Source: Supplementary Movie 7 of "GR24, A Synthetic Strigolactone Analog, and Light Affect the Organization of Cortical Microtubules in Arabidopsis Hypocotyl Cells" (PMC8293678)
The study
The authors grow Arabidopsis seedlings, wild type (Col-0) or max2-1 mutant (defective in the F-box protein MAX2, part of strigolactone and karrikin perception), in light/dark or in continuous darkness, with the synthetic strigolactone GR24, the strigolactone biosynthesis inhibitor TIS108 or solvent alone. They examine hypocotyl growth and cortical microtubules.

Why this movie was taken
It is the max2-1, 25 µM GR24 condition of a set of live recordings covering both genotypes and all treatments. It shows epidermal cells in the middle part of the hypocotyl of a dark-grown (etiolated) seedling, about 4 days old, grown on GR24 medium. Green is GFP-MBD, a microtubule-binding domain that labels microtubules. Single panel, structured illumination microscopy (SIM). The printed clock runs from 0 to 516 s over 28 frames, so about 19 s apart on average. Scale bar 10 µm.

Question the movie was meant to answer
How are the cortical microtubules arranged, and how do individual microtubules and their ends behave over time, in this mutant under this treatment?

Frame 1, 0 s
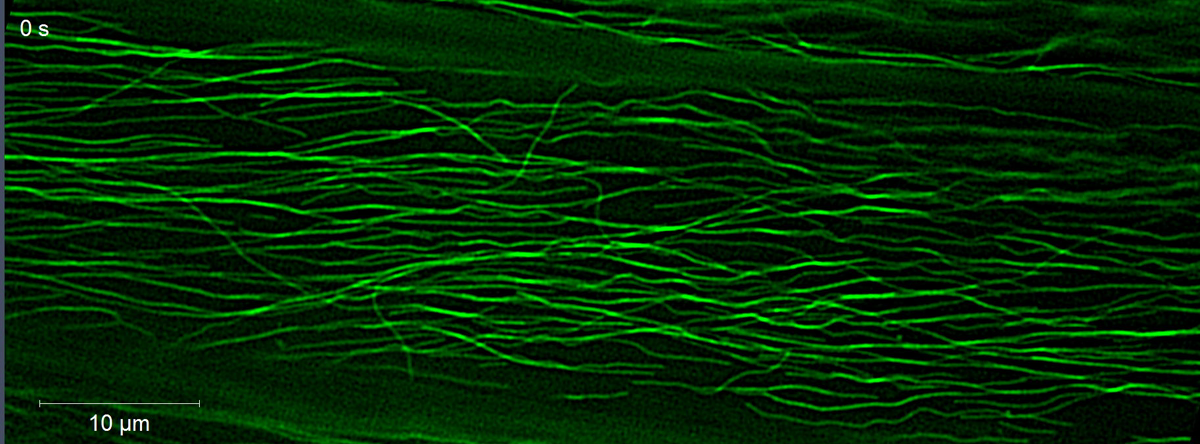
The cortical array of a hypocotyl epidermal cell is being filmed: microtubules held just beneath the plasma membrane, where they guide cellulose synthase and so help set the direction in which the wall yields. With no centrosome, plant cells nucleate microtubules across the cortex, often on existing ones. Plus ends then grow and shrink, minus ends released by katanin can slowly lose subunits, and encounters lead to bundling, crossover or catastrophe. GFP-MBD binds along the lattice, so it shows polymer and free ends but does not mark which end is plus, and it can itself stabilise or bundle microtubules somewhat.

Because max2-1 lacks the F-box protein that targets repressors for degradation in strigolactone and karrikin signalling, a GR24 effect here would point to a MAX2-independent route.

At the start the central cell has a dense, mostly longitudinal array, its microtubules lying roughly parallel to the long side walls. In other work such arrays often accompany slowing elongation, while transverse ones favour it. Brighter stretches are probably bundles, dimmer ones single microtubules or small groups. A few oblique or sharply curved microtubules cross the main set, and several free ends are visible. One frame cannot show which ends are growing, nor separate the effects of GR24, genotype and cell age.

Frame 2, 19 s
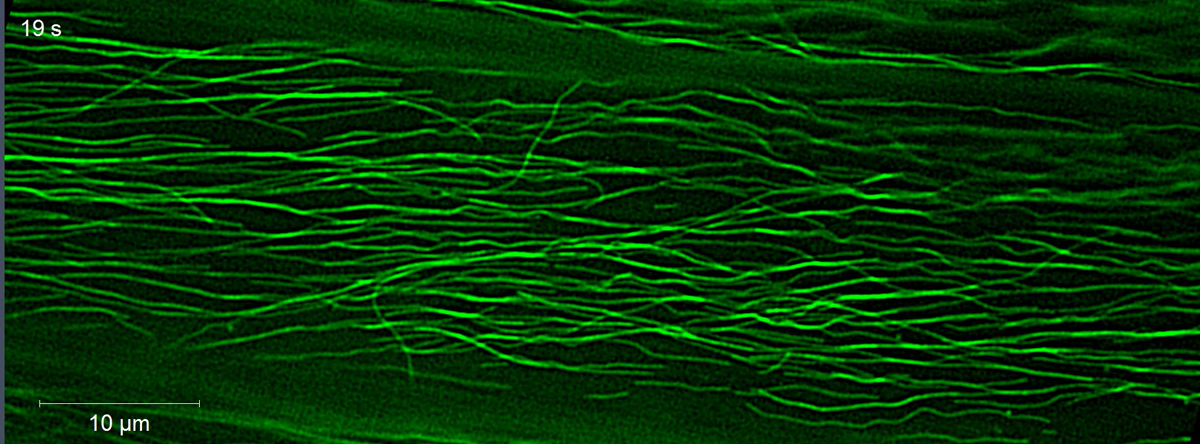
Cortical microtubules depolymerised across the field over these 19 s, and most of the lost polymer was longitudinal, yet the array kept its pattern. At least four aligned microtubules lost stretches of roughly 3 to 7 µm, including a thin one in mid-cell just below the main bundle, while almost no comparable stretch was gained. The most conspicuous single loss is oblique: on the left of the central cell, a microtubule crossing the array lost roughly 7 µm from its end. Averaging over 20 µm/min, this is probably plus-end shrinkage after catastrophe, since minus ends lose subunits far more slowly (about 19 against 1.4 µm/min in Arabidopsis cotyledon cells, PMC5443160). A second oblique microtubule retreated about 2 µm from the longitudinal ones it had reached, and the hooked one lost its distal arm, now ending near a crossing. Neighbouring microtubules stayed sharp, so loss of focus is unlikely.

Depolymerisation was therefore not selective for misaligned polymer, and the steep crossing microtubule persisted. GFP-MBD clearly does not freeze these ends. Whether collisions or katanin cuts triggered the shrinkage cannot be seen at this interval, and a GR24 effect cannot be judged without the solvent control.

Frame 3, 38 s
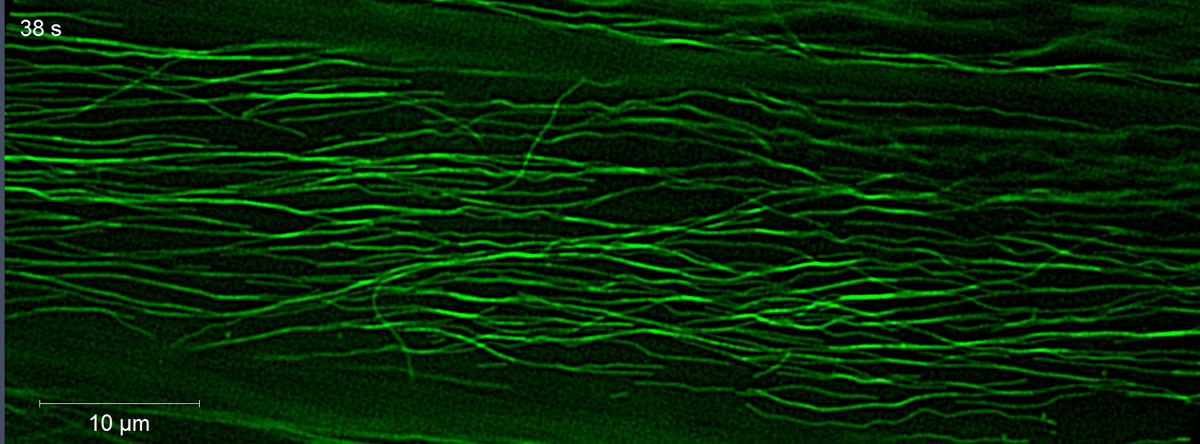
Aligned microtubules keep turning over: the largest losses are in the longitudinal array itself. In mid-cell, a longitudinal microtubule lost about 7 µm from one end while its neighbours stayed in place and sharp. That averages just over 20 µm/min, again probably plus-end shrinkage after catastrophe. In the left part of the cell, a longitudinal strand dimmed strongly along a similar length, and the remnant of the oblique microtubule beside it disappeared. Below mid-cell, near the lower crossing microtubule, a short longitudinal one lost about 3 µm and left a small remnant. Both steep crossing microtubules persist, which fits loss that does not single out misaligned polymer.

Other ends gained polymer far more modestly. A longitudinal microtubule at the upper left extended by just under 1 µm, about 2.5 µm/min, while an end in mid-cell advanced about half a micron to meet a neighbour at a shallow angle. In other work such encounters often lead to bundling (PMC4715342), but the outcome is not yet visible.

A gap of about 1 µm also opened in a previously continuous microtubule near the upper mid-cell, possibly from severing, though two overlapping microtubules drawing apart would look similar.

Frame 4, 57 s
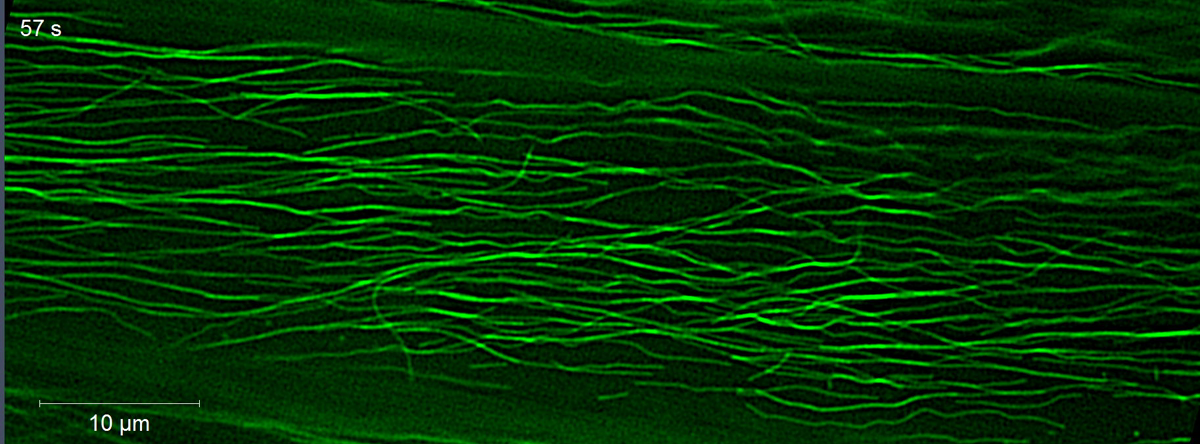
The upper steep crossing microtubule, stable until now, has depolymerised along much of its length. Its free end retreated about 5 µm, back past several longitudinal microtubules, leaving a stub whose base still curves into the array. That averages roughly 17 µm/min, probably plus-end shrinkage after catastrophe. The retained base would fit a minus end anchored where the microtubule may have branched from another, though its nucleation was not seen. The longitudinal microtubules it crossed remain in place, so their support does not depend on it.

Misaligned polymer is also being made. Right of mid-cell, the end of a longitudinal microtubule now turns sharply and runs about 2.5 µm across its neighbours, averaging some 8 µm/min, compatible with plus-end growth. At the lower right, two spurs of a little over half a micron now stand nearly at right angles on longitudinal microtubules that carried none 19 s ago, compatible with newly nucleated branches. The lower steep microtubule persists. The array therefore probably stays longitudinal through a balance of loss and addition, with discordant microtubules short-lived rather than prevented.

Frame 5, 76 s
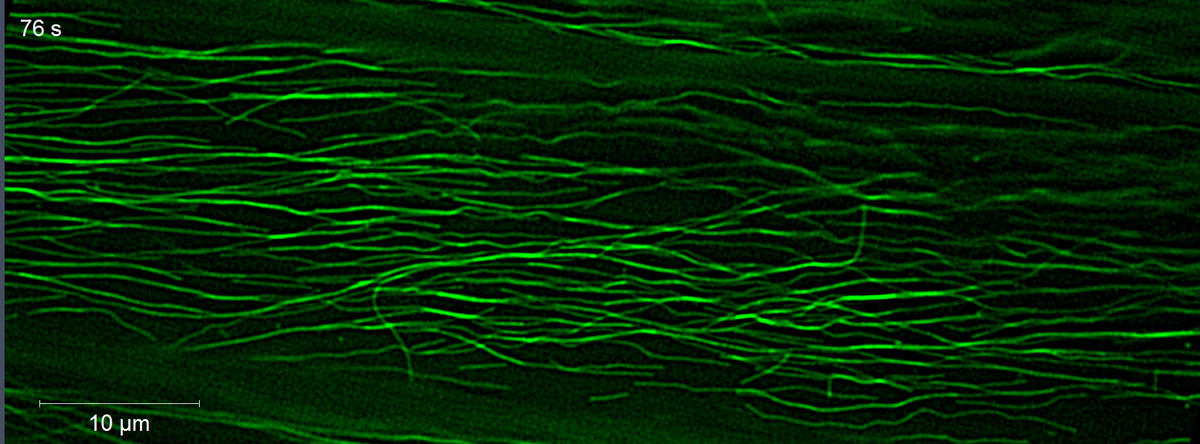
The upper steep crossing microtubule has finished depolymerising: the remaining stub, about 4 µm with its curved base, is gone, while the longitudinal microtubules it crossed stay in place. The averaged loss of at least 12 µm/min fits continued plus-end shrinkage without rescue. An anchored base, suggested earlier, was therefore not enough to preserve the polymer, though it may have held the minus end until shrinkage arrived. Aligned polymer is lost as well: just above, a longitudinal microtubule lost about 3 µm.

Meanwhile, right of mid-cell, the sharply turned microtubule has become much more distinct and gained about 1 µm, reaching the next longitudinal bundle. Its slower extension fits plus-end growth; its stronger GFP-MBD signal could reflect added polymer alongside it or better focus. At the lower right, both steep spurs lengthened to just over 1 µm with their bases still on the longitudinal microtubules where they arose, as branches would.

The lower steep microtubule persists. Discordant polymer is thus still replaced as it is lost, and the longitudinal array holds. Dimming at the upper right is probably defocus rather than depolymerisation.

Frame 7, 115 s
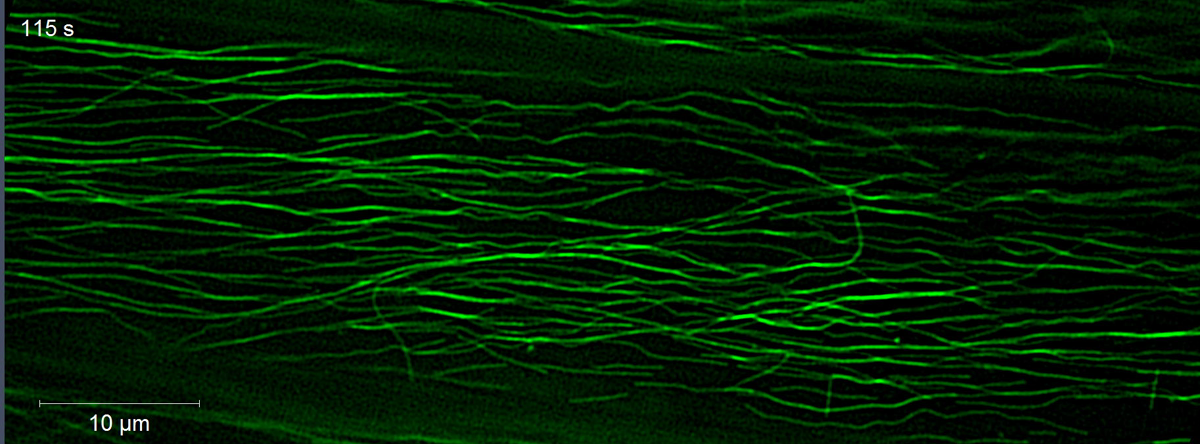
The turned end right of mid-cell is still growing, and its newest stretch appears only loosely tethered to the membrane. The whole distal arm swung away and then back by nearly 2 µm at its tip, ending curved the other way, which tip growth alone cannot do; cytoplasmic streaming probably pushes it. Partial detachment and swinging of growing ends has been seen in other Arabidopsis cells (PMC4715342). The arm gained roughly 1 µm and now meets a crossing of longitudinal microtubules, where its fate is not yet visible.

The two short steep microtubules at the lower right each lengthened steadily from just over 1 to just over 2 µm, about 2 µm/min, and their tips now pass across longitudinal neighbours. This supports the branch reading, and the rate is slow for a plus end (about 7 µm/min in Arabidopsis cotyledon cells, PMC5443160). In the neighbouring cell, a strongly curved microtubule also emerged.

Polymer is lost too: above mid-cell a longitudinal microtubule lost about 4 µm, and below it a bright oblique strand left a thinner one behind, probably because a bundled partner depolymerised. Clearer microtubules at the upper right support defocus earlier. The longitudinal order holds.

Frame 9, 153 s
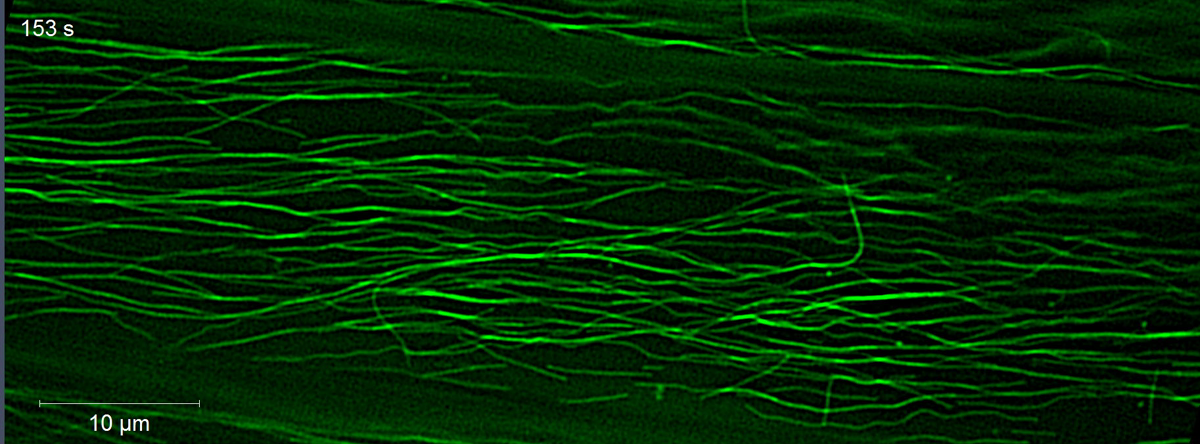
The turned microtubule right of mid-cell has crossed the longitudinal bundles instead of joining them or collapsing. Its end stalled at their junction for about 19 s, then reached roughly 1 µm beyond, about 3 µm/min in that step. Its arm is now brighter and straighter, probably lying closer to the membrane. Steep encounters end in crossover or catastrophe, and in other Arabidopsis cells crossovers are far more common (PMC4715342); each offers katanin a possible cutting site, though no cut is visible here.

Other misaligned polymer also grew: an oblique microtubule at the upper left gained about 1.5 µm, and the two short steep ones at the lower right lengthened slowly and steadily again, reaching about 3 µm. In the upper neighbouring cell, a steep microtubule became distinct and now curves into the longitudinal array, possibly by growing into alignment, although refocusing may contribute.

Losses fell mainly on aligned polymer: one longitudinal microtubule in the upper left of the cell lost about 4 µm within 19 s. The persistent lower steep microtubule retreated about 1 µm, far more slowly than the earlier collapses, compatible with minus-end loss or a brief plus-end excursion. Longitudinal order still holds.

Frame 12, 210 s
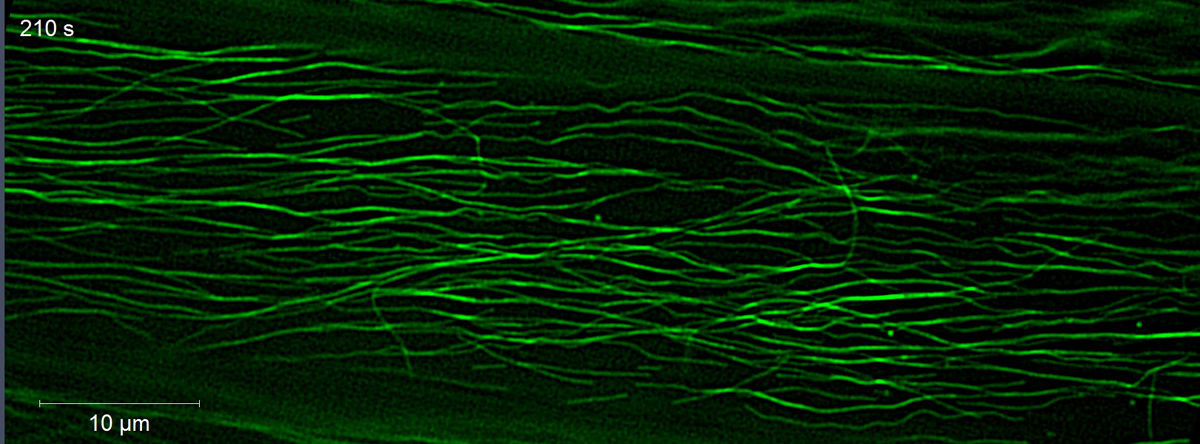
Discordant microtubules are now following different fates within the same array. The turned one right of mid-cell kept growing past its crossover, adding roughly 2 µm (about 2 to 2.5 µm/min), so crossing the bundles led to neither collapse nor alignment. In the last 19 s its arm dimmed just beyond the bend while neighbours stayed sharp. A bundled partner probably depolymerised there, leaving a thinner strand, and severing did not visibly detach the arm.

At the upper left, the end of a longitudinal microtubule curved out of the array, and a steep stretch now joins it to the end of an oblique microtubule about 3 µm away. That oblique end had stayed still since early in the recording, so the new stretch was probably built from the curved end, at some 7 µm/min, a second example of growth bending out of alignment.

By contrast, one of the two short steep microtubules at the lower right, about 3 µm long, vanished within 19 s, probably after catastrophe, as did the steep one in the upper neighbouring cell. The other lengthened to about 4 µm across two longitudinal microtubules. Aligned ends collapse in the same way: near the upper side wall, one that had advanced steadily at just under 2 µm/min lost about 4 µm in 19 s. Longitudinal order still holds.

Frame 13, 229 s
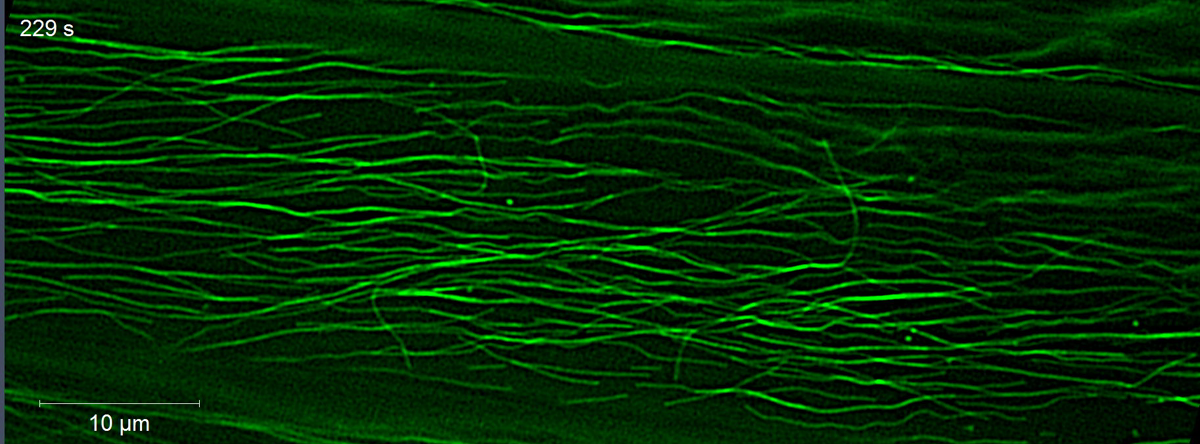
The array keeps exchanging misaligned microtubules while its longitudinal order holds. At the lower right, the remaining steep branch-like microtubule, which had grown slowly to about 4 µm, is gone within 19 s. A loss of at least 13 µm/min fits catastrophe without rescue, and a branch-like base was again not enough to preserve it. Meanwhile, below and right of mid-cell, a steep microtubule of about 3 µm has become distinct, its upper part meeting the longitudinal bundles. This could be a branch growing at up to about 9 µm/min, plausible for a plus end, but a faint trace was already there, so part of it may simply have settled closer to the membrane.

The turned microtubule right of mid-cell has nearly stopped: its tip moved by only a few tenths of a micron and now meets the end of a short microtubule. Its arm persists, so the pause has not yet led to catastrophe. Just beyond it, in the less sharply focused part of the cortex, another oblique microtubule lengthened by a few microns, although refocusing may contribute. The steep link at the upper left also persists.

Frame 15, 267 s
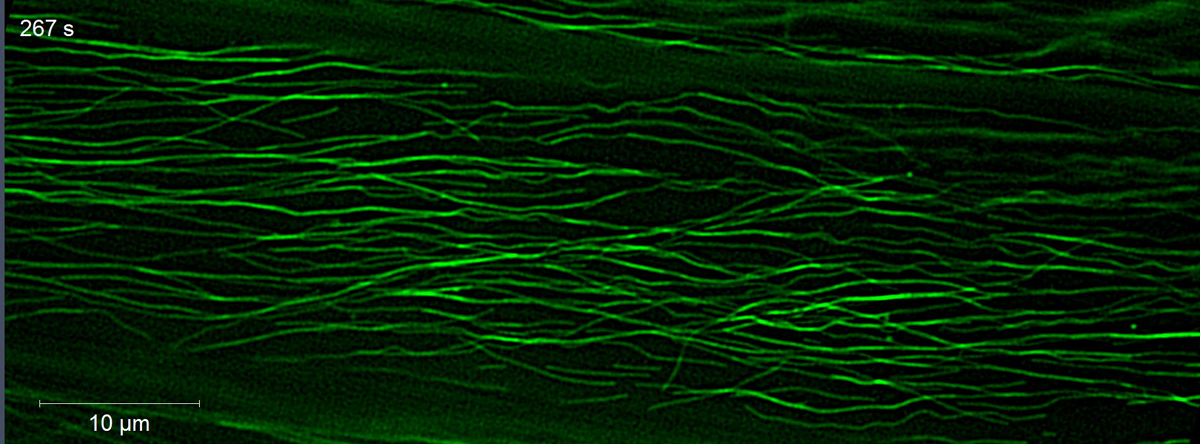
The cell has lost nearly all its conspicuous misaligned microtubules within 38 s, leaving the cortical array more purely longitudinal: stretches steeper than 30° to the cell axis fell from just over 1% of the labelled array to about 0.4%. The long-lived lower steep microtubule went first: its roughly 5.5 µm disappeared within 19 s, so surviving several minutes did not make it permanent. In the next 19 s the turned microtubule right of mid-cell lost its whole arm, about 8 µm, averaging at least 25 µm/min. Both rates fit plus-end catastrophe without rescue. The longitudinal stretch beyond the bend also dimmed, so shrinkage probably continued through the bend into the bundle it had left. The oblique microtubule just beyond it, over 4 µm long, vanished too.

At the upper left, the steep link collapsed over the same 19 s, down to the longitudinal microtubule it had curved from. The oblique microtubule it had met stayed unchanged, so the link was probably a separate microtubule.

Removal was not complete: the steep microtubule below and right of mid-cell lengthened by just under 1 µm, about 1.5 µm/min. The near-simultaneous losses could be chance or share a trigger; no severing is visible.

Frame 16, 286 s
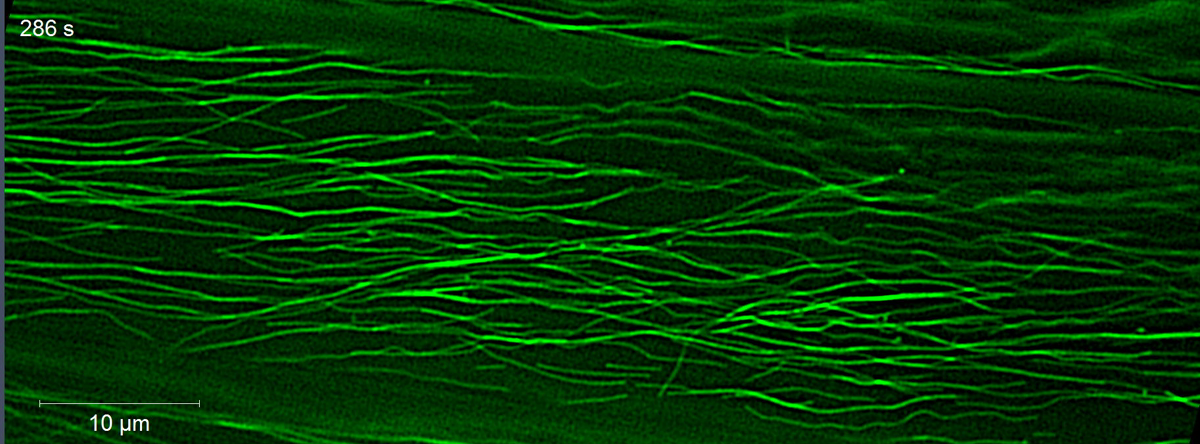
Aligned microtubules now take the losses: the array stays longitudinal and no new long discordant microtubule replaces those that collapsed, but several longitudinal ones depolymerised within 19 s. Near the lower side wall, an end that had been advancing steadily at about 1.7 µm/min lost roughly 5 µm, at least 16 µm/min, the pattern expected of one plus end switching from growth to catastrophe. Further right, a slightly oblique microtubule joining two strands lost several microns as well, and in the left part of the cell three others shortened by about 2.5 µm.

Bundled strands also exchange members. Toward the right of the cell, the bright stretch of one longitudinal strand shortened by roughly 2 µm while a thinner strand continued beyond it, so one bundled partner probably depolymerised and left the other as the track. Bundles can thus keep their position while their members change.

The steep microtubule below and right of mid-cell gained another half micron or so, about 2 µm/min, and its tip now passes beyond the first longitudinal microtubule below it, a crossover rather than a collapse. Its steady, slow extension strengthens the case for real growth rather than settling into focus. Fading at the upper right is probably defocus, not polymer loss.

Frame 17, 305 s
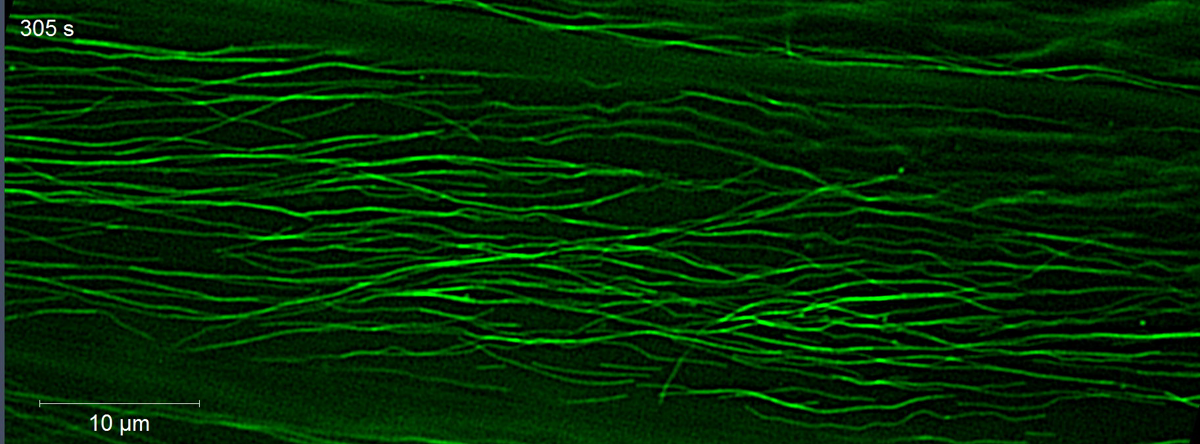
The array is in a quieter phase: it stays longitudinal, no long misaligned microtubule appears, and less polymer is visibly lost than in any interval so far. The clearest loss, about 2.5 µm, is the rest of a slightly oblique microtubule below mid-cell that had begun to shorten in the previous interval. In the left part of the cell, a longitudinal strand dimmed along roughly 2 µm while a thinner strand remained, so a bundled partner probably depolymerised.

Single ends otherwise changed little, and no new stretch much longer than a micron was added. A longitudinal microtubule nearer the upper side wall extended by about half a micron, and one lower down lost about 1 µm, well below the earlier collapses.

The steep microtubule below and right of mid-cell gained under half a micron, and its tip remains beyond the longitudinal microtubule it crossed. Crossing has therefore neither triggered catastrophe nor turned it into alignment.

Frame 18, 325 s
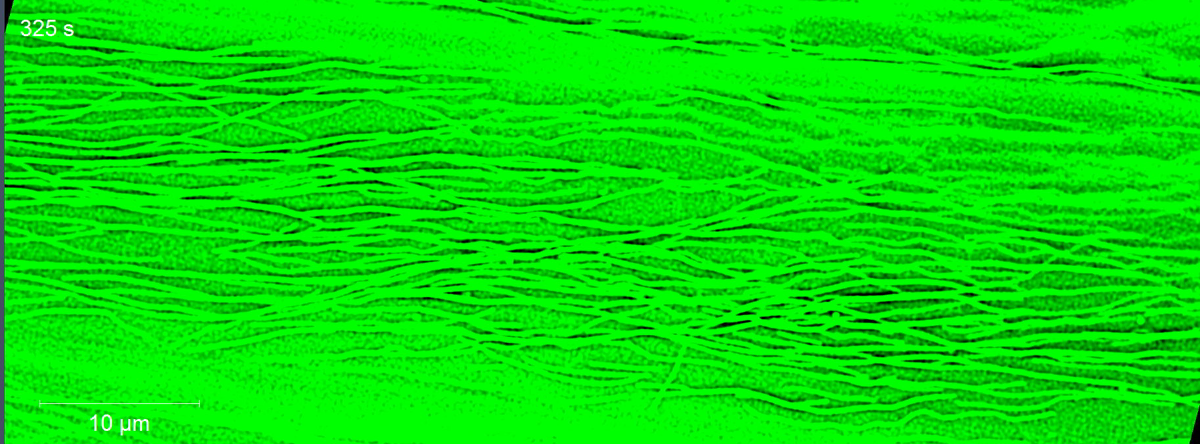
The longitudinal array appears to hold its arrangement over these 19 s, with no collapse or new long discordant microtubule that can be identified securely. The sudden brightening is not a burst of polymerisation or GFP-MBD binding: it affects both cells and the background between microtubules equally, so it is almost certainly a change in display or exposure scaling.

Beneath it, the main strands and crossings in the right half of the cell keep their positions, and the end of a short longitudinal microtubule there has not measurably moved. The steep microtubule below and right of mid-cell also persists, so crossing the longitudinal microtubule has still not triggered complete depolymerisation.

Saturation hides differences between single microtubules and bundles and makes faint ends look longer. Exchange of bundled partners, seen just before, therefore cannot be followed here, and slow growth or shrinkage may have gone undetected.

